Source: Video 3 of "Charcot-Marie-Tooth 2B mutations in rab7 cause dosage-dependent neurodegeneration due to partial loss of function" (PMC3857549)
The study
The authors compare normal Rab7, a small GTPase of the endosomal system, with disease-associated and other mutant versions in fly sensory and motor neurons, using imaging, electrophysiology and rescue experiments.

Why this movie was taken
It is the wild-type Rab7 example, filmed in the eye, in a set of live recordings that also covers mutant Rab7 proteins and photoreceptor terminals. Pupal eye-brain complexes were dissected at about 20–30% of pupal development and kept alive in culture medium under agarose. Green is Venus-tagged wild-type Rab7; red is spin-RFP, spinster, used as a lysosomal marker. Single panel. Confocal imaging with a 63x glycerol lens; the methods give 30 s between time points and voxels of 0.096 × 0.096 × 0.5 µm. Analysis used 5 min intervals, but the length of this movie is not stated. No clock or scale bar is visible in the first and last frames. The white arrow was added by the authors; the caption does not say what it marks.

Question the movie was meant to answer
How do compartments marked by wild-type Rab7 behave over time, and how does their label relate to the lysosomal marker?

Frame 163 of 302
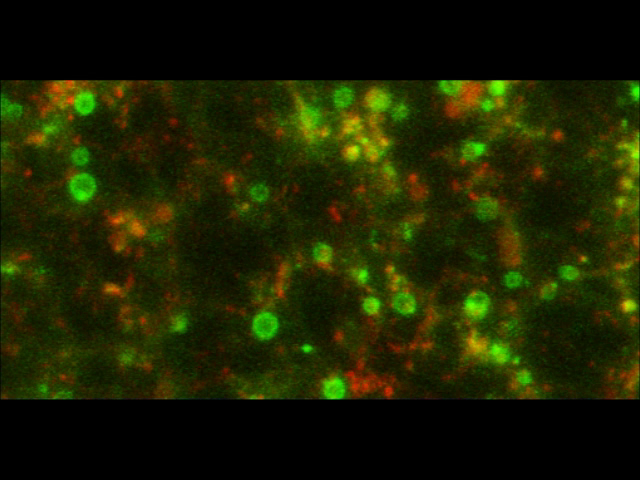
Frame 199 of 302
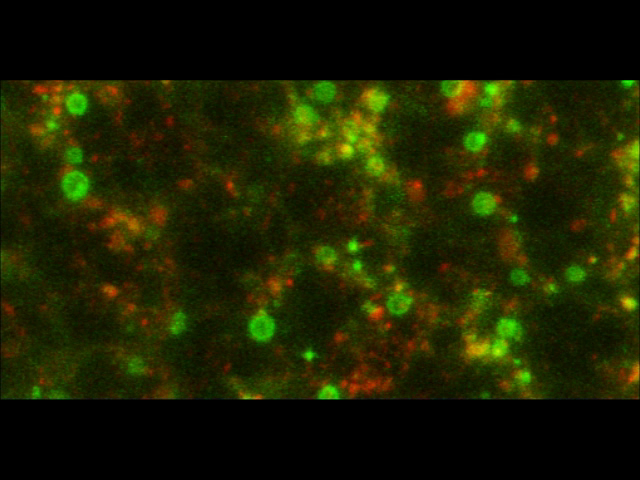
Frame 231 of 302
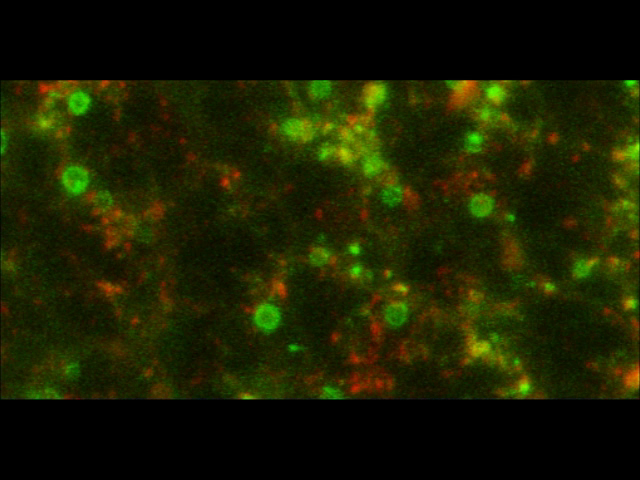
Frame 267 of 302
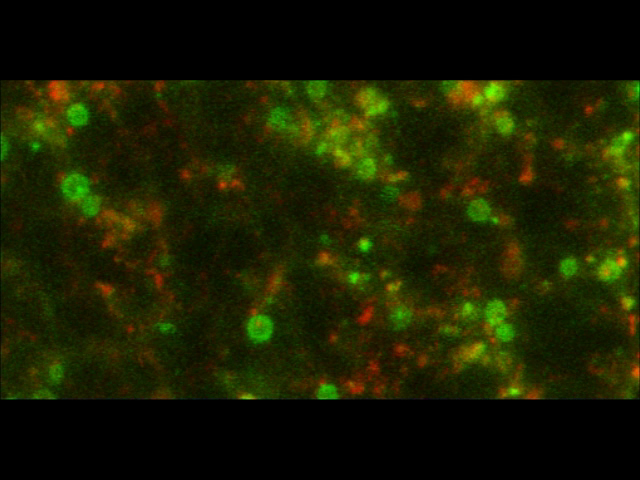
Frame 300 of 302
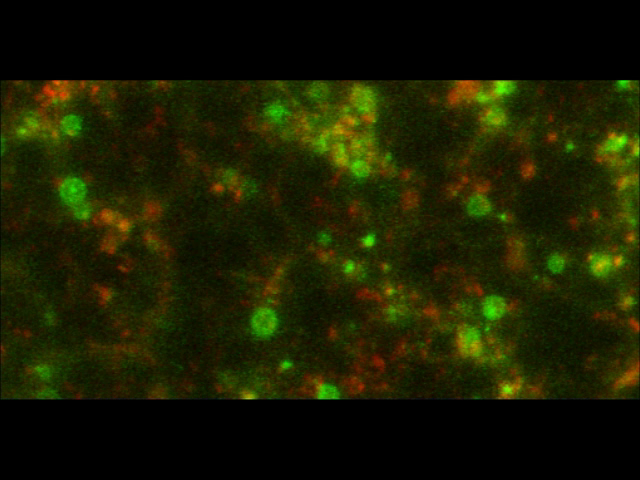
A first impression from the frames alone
A faint Rab7 patch persists just above the site of the apparent Rab7-to-Spinster conversion, so the endosome may have parted from its lysosome. Seen: at 223-231 a Rab7 ring has Spinster membrane on its lower right. At about 240-248 the ring gives way to a Spinster-rich body, while a small faint Rab7 patch lies roughly one endosome diameter above it. The patch is still there through 300. Known: Rab7 can be released from maturing endolysosomes, but docked endosomes and lysosomes can also separate. Inference: the best maturation candidate may be an un-docking, in which the Rab7 endosome slid up and partly out of plane and left the lysosome behind. Alternatively, the patch is Rab7 membrane shed during maturation, which would be more novel. The earlier notes do not mention this patch.

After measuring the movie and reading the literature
Small Rab7 dot beside a converting endosome
In one endosome that turns lysosome-like, a faint spot of the endosome protein Rab7 does sit just above it, but the spot was already there while the endosome was still intact, so it is more likely a small separate vesicle than the endosome itself slipping away.

The tests that would decide this question, following both objects through the z-stack and labelling the cargo, cannot be run on these files. Everything below concerns one endosome and one event.

Large Rab7-coated endosomes in fly photoreceptors sometimes lose Rab7 and become rich in the lysosomal protein Spinster. The arrowed endosome is the paper's wild-type example. The first reader saw a faint Rab7 patch above it and asked whether the endosome had moved off and left a lysosome behind.

The patch exists. It is green without red and stands above nearby cytosol in 16 of 16 images from frame 231. It is also visible, unmentioned, in Figure 5D at 120 to 180 seconds.

Its timing argues against the proposed story. The movie holds 63 distinct images. The patch is marginal at frames 226-230 and clear at 231-234, while the ring below is intact and as bright as before. A dim gap separates them. One object cannot be in both places, and the first reader named this as the refuting observation.

The quantities mostly agree. Over the next six images the body loses about 9,000 units of Rab7 in place, and its Spinster doubles; the patch does not gain. A wider disc also loses Rab7, but its Spinster rises only about a fifth, so part of the apparent gain is gathering of Spinster already alongside.

The likeliest explanation, about 65%, is a separate small Rab7 vesicle that entered the view. Some measurements weaken this. A comparable dot lies near 22% of large Rab7 objects in any one image, but in only 14 of 92 windows does one stay as long. The patch may therefore be tethered. It also grows late while the body fades, which permits slow transfer. And the ring dimmed by a third and recovered earlier, so in-place conversion is itself not proven in a single displayed view.

Shedding of Rab7 membrane remains possible. In mammalian cells Rab7 vesicles are known to split from Rab7/LAMP1 vesicles. Here no bridge is resolved and the body does not dim when the patch appears. In Video 1, the one other conversion I could follow also had Rab7 vesicles beside it before and after; this is too few to be a rule.

One incidental point: by eye, each printed 30-second step of Figure 5D spans four movie images, so either images are about 7.5 seconds apart or printed times are compressed.

Seen: a real patch, misdated. Untested: its origin and role. The un-docking interpretation is not supported.

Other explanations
1. SHED RAB7 MEMBRANE (about 15%). For: appears from t46, close, no red, persists more than most neighbours (14/92). Against: no bridge resolved; body does not drop when the patch appears although 2.9k would be several SDs of body noise; no gain during t47-53.
2. INCOMING OR TETHERED vesicle that interacts with the body (about 10%). For: persistence. Against: no merger by t62.
3. UN-DOCKING, patch = the ring after sliding up and out of plane (about 5%). For: body dims in plane, earlier reversible dip, red already beside the ring. Against: ring and patch coexist; body stays put and keeps green centred on the red mass to about t57. 
4. Ring leaves axially, patch unrelated (about 5%): not excluded in two dimensions.
Noise: rejected (16 of 16 images; also printed in Figure 5D).

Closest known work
Nearest: PMC3200357 (opened, passages): in mammalian cells, Rab7-only vesicles tracked back to splitting from Rab7/LAMP1 vesicles and often merged again (50 Rab7 and 50 LAMP1 trajectories). Same: small Rab7 vesicles next to and exchanging with lysosomal compartments. Different: cells, markers, not linked to Rab7 loss by the parent. 
PMC3857549 (opened): the same event, patch printed but undescribed. 
PMC5026700, PMC8186482 (opened, passages): kissing, fusion and untethering of late endosomes and lysosomes, the known form of un-docking. 
PMC8635980 (opened, passages): small Rab11 vesicles contacting maturing Rab5 or Rab7 endosomes. 
PMC3972680: abstract only. 
Left as new: only that one fly Rab7 endosome had a persistent small Rab7 neighbour from just before its conversion; no new mechanism.

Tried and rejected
Field drift: step shifts at most 0.4 px. Bleaching or general defocus: reference ring stable. Noise: random-disc null. In-plane conservation of Rab7: fails. Co-movement: uninformative at 15 steps. Automatic search for other conversions in Video 3 gave 19 flagged windows of 487, including the arrowed body; drift into neighbours can trigger it, I did not validate them, so they give no count of conversions with or without a patch. First loading of other movies ran out of memory, redone. Z-stack and cargo tests impossible here.

